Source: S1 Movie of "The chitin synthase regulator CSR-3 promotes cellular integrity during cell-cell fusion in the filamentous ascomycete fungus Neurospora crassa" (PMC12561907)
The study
The authors ask whether cell wall synthesis, and not only cell wall breakdown, matters when two fungal cells fuse. They study CSR-3, a predicted regulator of the enzymes that make chitin, using a gene knockout, GFP tagging and live imaging.

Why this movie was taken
It is part of the basic description of where CSR-3 is in the cell. It shows germlings (germinated asexual spores), which can fuse with one another during colony establishment. The strain, SH_125, lacks its own csr-3 gene and instead expresses CSR-3 with GFP at its N-terminus from the ccg-1 promoter. Left panel: DIC (transmitted light). Right panel: GFP-CSR-3 fluorescence (green) of the same field. No other marker is used. The printed clock runs from 00:00 to 00:38, read as hours:minutes because the caption gives about 40 min. The file has 20 frames, so about 2 min apart, although the caption says a picture every 30 s. Scale bar 5 µm.

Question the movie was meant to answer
Where is GFP-CSR-3 in the two germlings, and does its distribution change over time?

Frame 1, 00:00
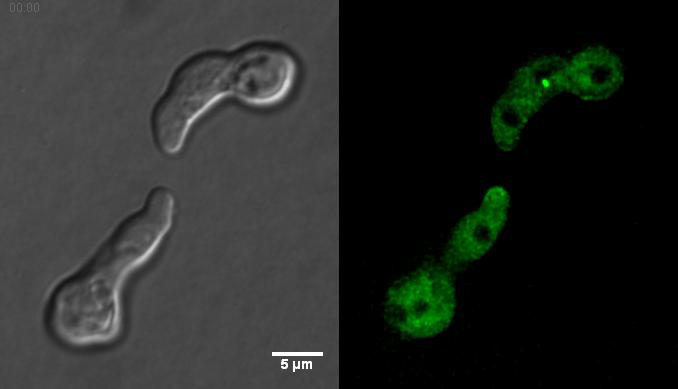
These two Neurospora germlings are polarised cells, each a rounded spore that has put out a germ tube, and their tips face each other across roughly 3.4 µm of medium. In N. crassa, germlings that sense each other grow toward one another, then attach, open their walls at the contact point and merge cytoplasm. The facing tips fit that behaviour, but one frame cannot show attraction. Tip growth needs new wall, including chitin, made by synthases in the plasma membrane. In yeast, a related regulator, Chs4, activates the chitin synthase Chs3 and anchors it at the bud neck, slowing its endocytosis; it is not needed to deliver Chs3 to the membrane (PMC9603707). The movie asks whether CSR-3 similarly gathers at particular sites, and when.

For now most GFP-CSR-3 is spread through the cytoplasm of both spores and germ tubes, with no continuous outline of the cell surface. Expression from the ccg-1 promoter, rather than its own, could enlarge this pool. The protein is excluded from round bodies about 1.5 to 2 µm across, probably nuclei, though vacuoles are possible without a marker. The upper germling also holds one compact, bright spot beside such a body, well behind its tip; this could be a vesicle cluster or a protein aggregate. Neither tip has a comparable focus, although the lower tip is slightly enriched.

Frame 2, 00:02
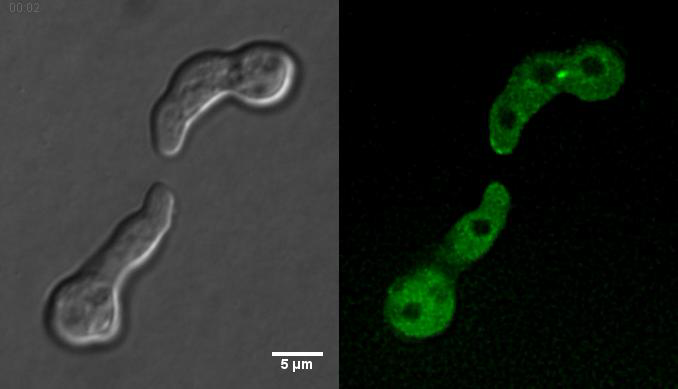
The upper germling has begun to gather CSR-3 at the cell surface of the tip facing its partner: GFP-CSR-3 now forms a thin, patchy crescent along the apex, brighter than the cytoplasm behind it. Secretory vesicles probably deliver it there, or it is recruited from the cytoplasm, placing a chitin synthase regulator where new wall would be added. The lower tip has instead lost its slight enrichment, so the two cells differ at this moment. In N. crassa, partner tips are known to alternate in recruiting the signalling proteins MAK-2 and SO, each staying at a tip for roughly 4 min (PMC6455062), but one change cannot show that CSR-3 alternates too. The gap narrows by about 0.8 µm, consistent with growth toward each other.

The compact spot has moved almost 2 µm, away from the tip to the neck of the spore. It is therefore mobile, as a vesicle cluster or a drifting aggregate would be, and did not itself supply the crescent.

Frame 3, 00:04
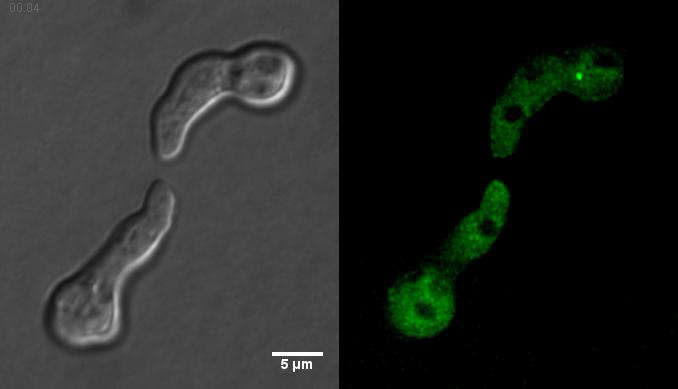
The upper germling has lost most of the CSR-3 crescent at its apex within two minutes: only a faint trace remains along the tip, barely brighter than the cytoplasm behind it. CSR-3 may therefore stay at the apical membrane only briefly, perhaps being retrieved by endocytosis or released back into the cytoplasm. The whole upper cell is also dimmer, so a small focus shift could exaggerate the loss. The lower tip is evenly filled and has formed no crescent in return, so alternation between partners remains unsupported.

Both tips still advance, closing the gap from about 2.7 to 2.2 µm. Visible growth evidently does not require a strong CSR-3 cap at every moment.

The compact spot has moved another 1.6 µm or so, from the neck into the upper spore. Two steps in the same direction suggest transport or cytoplasmic flow more than random drift, and again carry it away from the growing tip.

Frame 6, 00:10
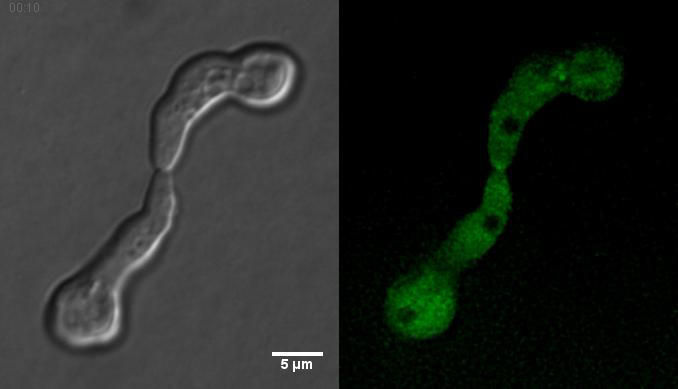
The two germlings have met tip to tip, ending the approach phase. Both tips extended by similar amounts, about 1 µm each, and closed the remaining 2 µm steadily over roughly four to six minutes, so neither cell simply grew into a passive partner. Both also tapered as they met, consistent with growth focused on a small apical area.

During most of this advance GFP-CSR-3 stayed cytoplasmic, with no strong cap on either tip. On contact, a small, weak enrichment appears at the junction, mainly on the upper germling's side. This may be the start of CSR-3 recruitment to the contact site, but two closely apposed cytoplasms could also add up there. The signal narrows sharply at the junction, and a boundary remains in DIC, so cytoplasmic fusion is not shown.

The compact spot has returned from the upper spore to the neck, which weakens my earlier reading of one-way transport; it appears to shuttle or drift.

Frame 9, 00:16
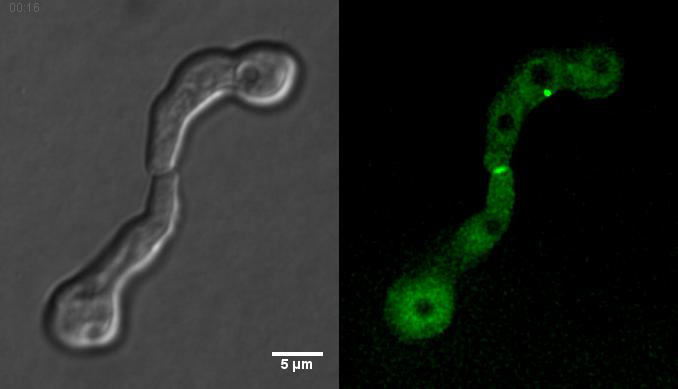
The attached germlings are now concentrating CSR-3 where they touch. The weak junction signal at 00:10 became a distinct dot by 00:12, brightened by 00:14, and is now a continuous band about 1.5 µm long across the interface. It far exceeds what two adjoining cytoplasms would add up to, so the overlap explanation I left open no longer suffices. CSR-3 is probably recruited to the apposed plasma membranes, but which cell supplies it cannot be resolved.

Meanwhile both tapered tips broaden and flatten against each other, turning a point contact into a wider face. Growth has evidently shifted from extension to remodelling of the contact zone. CSR-3 could support local chitin synthesis there, perhaps reinforcing the joint before the wall is opened, though GFP does not report enzyme activity. The DIC boundary persists, and fusion is still not shown.

The compact spot, not visible at 00:12, has stayed at the inner edge of the upper germ tube since 00:14, away from the junction.

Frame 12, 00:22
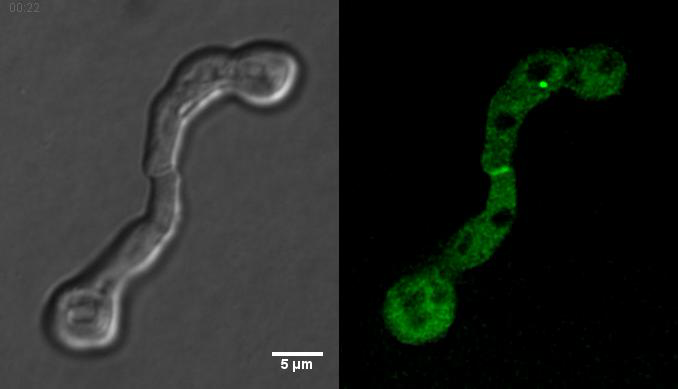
The contact site passes a peak of CSR-3 recruitment and then keeps a thinner layer. The band at the interface widened from about 1.5 to 2.2 µm and was thickest and brightest at 00:18, roughly eight minutes after contact. By 00:20 it had thinned and lost about three quarters of its excess over the cytoplasm, and at 00:22 it remains a narrow line across nearly the whole joint. The neighbouring cytoplasm dimmed only by about an eighth over the same two minutes, so bleaching is unlikely to explain the loss, although a focus shift may contribute. Probably delivery has slowed, or some CSR-3 is being retrieved, after an early burst that could support wall synthesis around the joint.

The line shows no clear gap and the DIC boundary persists. The excluded bodies stay on their own sides, and the lower germ tube remains about one and a half times as bright as the upper, so there is still no evidence of an open pore.

A second compact spot appeared in the lower spore at 00:20 while the upper spot remained visible, then vanished. Such spots are therefore not unique to one cell, and my earlier tracking of a single shuttling spot is less certain.

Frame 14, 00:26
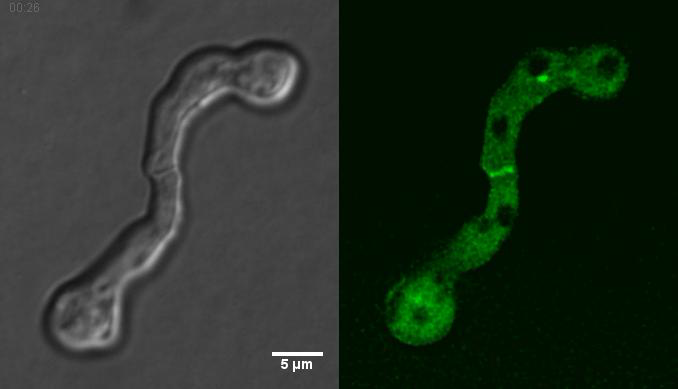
The fusion pair holds CSR-3 at the contact site instead of continuing to lose it, and briefly adds more. At 00:24 the line brightens to nearly three times the neighbouring cytoplasm, its excess about half as much again as at 00:22 though still well below the 00:18 peak; by 00:26 it has thinned again to a little over twice the cytoplasm. The decline I attributed to slower delivery or retrieval was therefore not a steady one. Continued exchange at the apposed membranes, with delivery and removal alternating in balance, would fit this better than a fixed layer, though a change of focus could contribute and one rebound is thin evidence. The line also lengthens, from about 1.9 to 2.4 µm, and now reaches almost from edge to edge.

By 00:26 the line is slightly stepped, its two halves offset but joined. It probably follows an uneven interface; with no central gap and the DIC boundary still continuous, I would not call it a pore. The excluded bodies shift within their own cells, and none crosses.

The lower spore again shows a compact spot at 00:24, reduced to a diffuse patch by 00:26, while the upper spot stays near its spore neck. Neither approaches the joint, so these spots still give no sign of supplying it.

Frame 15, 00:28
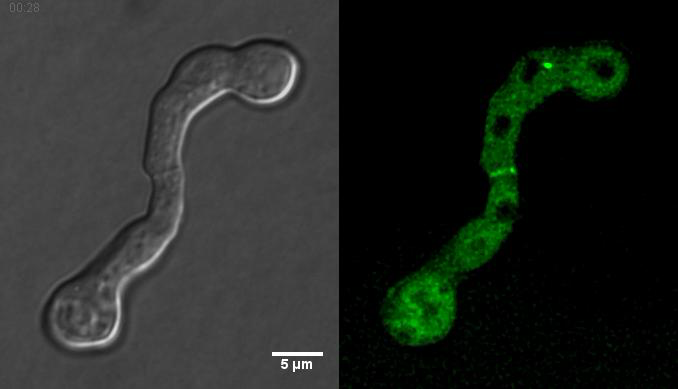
The germlings still hold CSR-3 across their joint, but the layer is becoming uneven. GFP-CSR-3 spans about the same width as at 00:26, yet the line is thinner, and one edge now carries a small bright dot separated from the rest by a dimmer stretch. CSR-3 may be redistributing within the apposed membranes, with some lost from between the brighter parts. A first opening in the wall could also produce such a notch, and the DIC boundary, continuous at 00:26, is now broken into segments. But the DIC break lies nearer the opposite edge than the notch, and no excluded body has crossed. The focal plane also shifted between these two frames, enough to sharpen the cell outlines, so a different optical section could account for both changes, and I would not call this a pore.

In the lower spore, the single central excluded body gives way to several irregular pockets, probably vacuoles or nuclei moving through the optical section. The upper compact spot moves about 1.4 µm around an excluded body, still far from the joint.

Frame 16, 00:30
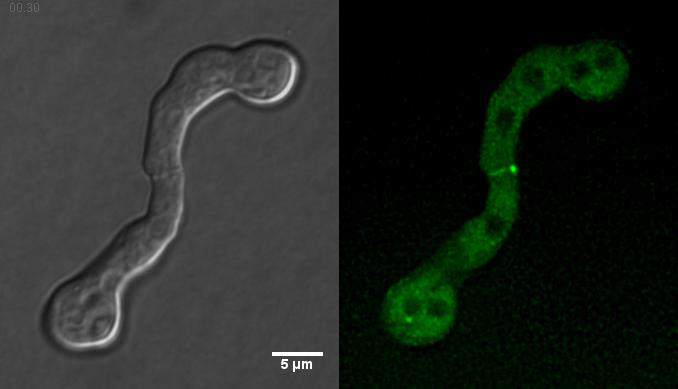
The fusion pair is concentrating CSR-3 at one edge of the joint while the rest of the layer weakens slightly. The small edge dot seen at 00:28 is now a compact focus about 0.7 µm across, the brightest structure in either cell at about four times the cytoplasm, while the line leading to it has dropped only from about 2 to 1.7 times the cytoplasm. So little lost from the line may not account for the focus by movement along the membranes alone; local delivery, or a mobile spot arriving at the joint, could add to it. A bright rim around an opening would be another explanation, but only one edge is bright.

The faint line still reaches the focus, so the notch has not widened. The DIC boundary is still broken into short beads and segments, now without a further focus change, so it no longer argues firmly against a first opening; organelles lying against the wall could also interrupt it.

The nearest excluded body in the lower germ tube moves almost 2 µm away from the joint, so nothing yet suggests passage between cells. The upper compact spot has disappeared and one reappears in the lower spore, probably as each moves through the optical section; neither can be linked to the new focus.

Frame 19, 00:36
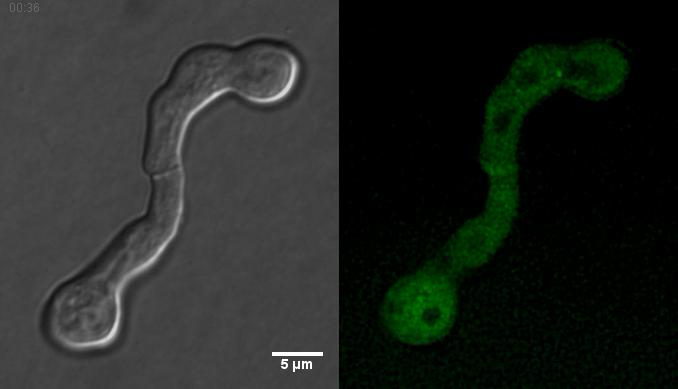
The germlings have released most CSR-3 from their joint, ending about 20 minutes of enrichment there. The bright edge focus was lost within two minutes; at 00:32 only a short patch in the middle of the joint still stood at twice the cytoplasm, at 00:34 almost nothing rose above it, and a faint trace shows at 00:36. Cytoplasmic signal was still strong when the layer vanished and the cell outlines kept the same focus since 00:28, so neither bleaching nor a large focus shift explains the loss. Endocytic retrieval or release into the cytoplasm probably removed it, as expected if CSR-3 is needed only while the contact is being remodelled. The edge focus I read as concentration at the joint was short-lived, and could have been a passing mobile spot.

The DIC line was still broken at 00:32 and had a clear gap in its middle at 00:34, just as the CSR-3 layer disappeared, but it is continuous again at 00:36. The GFP level, about a third higher on the lower side just after contact, now differs by less than a tenth across the joint. Both would fit a narrow opening and some mixing; organelles passing in front of an intact wall, and cell thickness, could also produce them. An excluded body in the upper germ tube moved about 2 µm toward the joint at 00:34 and most of the way back by 00:36, but none crosses, so fusion remains unproven. Compact spots still come and go in both cells, away from the joint.

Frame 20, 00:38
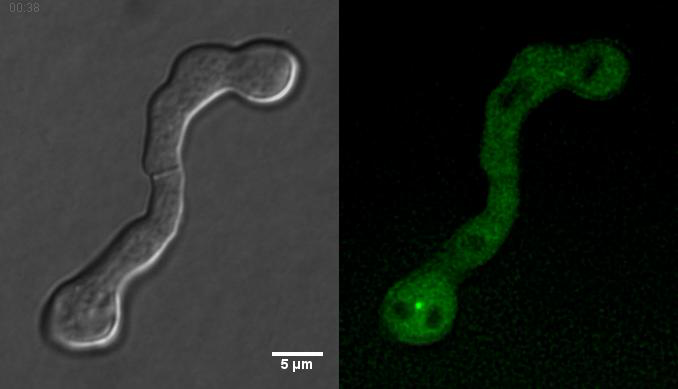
The fusion pair has now cleared CSR-3 from its joint. The faint trace left at 00:36 is gone, and GFP-CSR-3 runs through the contact site at ordinary cytoplasmic level, with no step in brightness between the two sides. Both cells are dimmer overall than at 00:34, but the layer had already gone by then, which supports release or retrieval of the membrane-associated pool rather than a general loss of signal. Over the whole movie, CSR-3 is mainly cytoplasmic and gathers at the joint only for a limited period after contact, probably while the apposed walls are being remodelled.

The DIC line across the joint is continuous and sharper than at any earlier time. It could be an intact, perhaps reinforced wall, or the remaining rim of a pore outside this focal plane. The matched brightness would fit mixing, but the same label in both cells cannot prove it, so the movie ends without showing fusion. The upper excluded body now lies almost 3 µm farther back than at 00:36, and none is visible near the joint in the lower germ tube; neither was seen to cross.

A bright compact spot is visible in the lower spore between two excluded bodies, some 15 µm from the joint. It could be a vesicle cluster or an aggregate, and nothing links it to the CSR-3 that left the interface.

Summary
Germlings fuse by growing tip to tip, attaching, and remodelling the two walls between them. CSR-3 probably helps chitin synthases act where wall is built. At the start, most GFP-CSR-3 was cytoplasmic and excluded from round bodies, probably nuclei or vacuoles. The upper tip carried a brief apical crescent at 00:02, largely lost by 00:04. Both tips then grew about 1 µm each and met by 00:10, with only weak signal at the junction. CSR-3 formed a dot there by 00:12 and a band by 00:16, brightest at 00:18, while the pointed tips flattened into a broad contact face. A thinner line followed, with a partial rebound at 00:24; it became uneven at 00:28 and carried a bright edge focus at 00:30. A short patch remained at 00:32, almost nothing at 00:34, and none stood out at 00:38. CSR-3 therefore joins the contact zone after touching and leaves about 22 to 24 minutes after contact, probably serving a limited period of wall remodelling. The DIC boundary was broken from 00:28 to 00:34 and continuous again afterwards. Neither chitin synthesis nor cytoplasmic fusion was shown directly.

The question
GFP-CSR-3 is mainly cytoplasmic in both germlings throughout, with occasional compact spots, and its distribution clearly changes at the contact site. It is diffuse before contact (00:00) apart from the brief crescent at 00:02, weakly enriched at contact (00:10), a line across the interface (00:16–00:28, including 00:22), an edge focus with a weaker line (00:30), and absent from the joint at 00:38. The movie answers the question clearly at the level of the cell. It answers only partly which membrane holds the protein, which partner supplies it, and whether its loss coincides with pore opening. This is one pair, in one optical section whose focus shifts between 00:26 and 00:28, with expression from a non-native promoter.

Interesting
1. As CSR-3 cleared, the DIC line across the joint was broken, with a clear mid-joint gap at 00:34, and the brightness of the two germ tubes, about a third higher on the lower side just after contact, became nearly equal. This could be pore opening, but the DIC line was continuous and sharp at 00:36–00:38, as an intact or reinforced wall, or a pore rim, would appear. I am confident of the clearing, not of its cause. Pairing a GFP-CSR-3 germling with one carrying cytoplasmic mCherry, imaged in z-stacks, would time mixing against loss.

2. The upper tip alone carried a crescent at 00:02, gone two minutes later. This could be a growth pulse or part of the partners' alternating signalling. Confidence is low, from one event. Imaging every few seconds with tagged MAK-2 or SO would test it.

3. Compact spots appeared in both cells, usually far from the joint. They could be vesicle clusters, endosomes or aggregates caused by expression level. Their presence is certain, their identity unknown. In the paper's other movie, the same strain gathers GFP-CSR-3 in short-lived bright patches at the cell edge during lysing-enzyme treatment, and at a forming septum, so recruitment is not special to fusion and may follow wall building or damage generally. Native-promoter tagging, FM4-64 and a tagged chitin synthase would distinguish these, and a photoconvertible CSR-3 could show whether any spot feeds the joint.

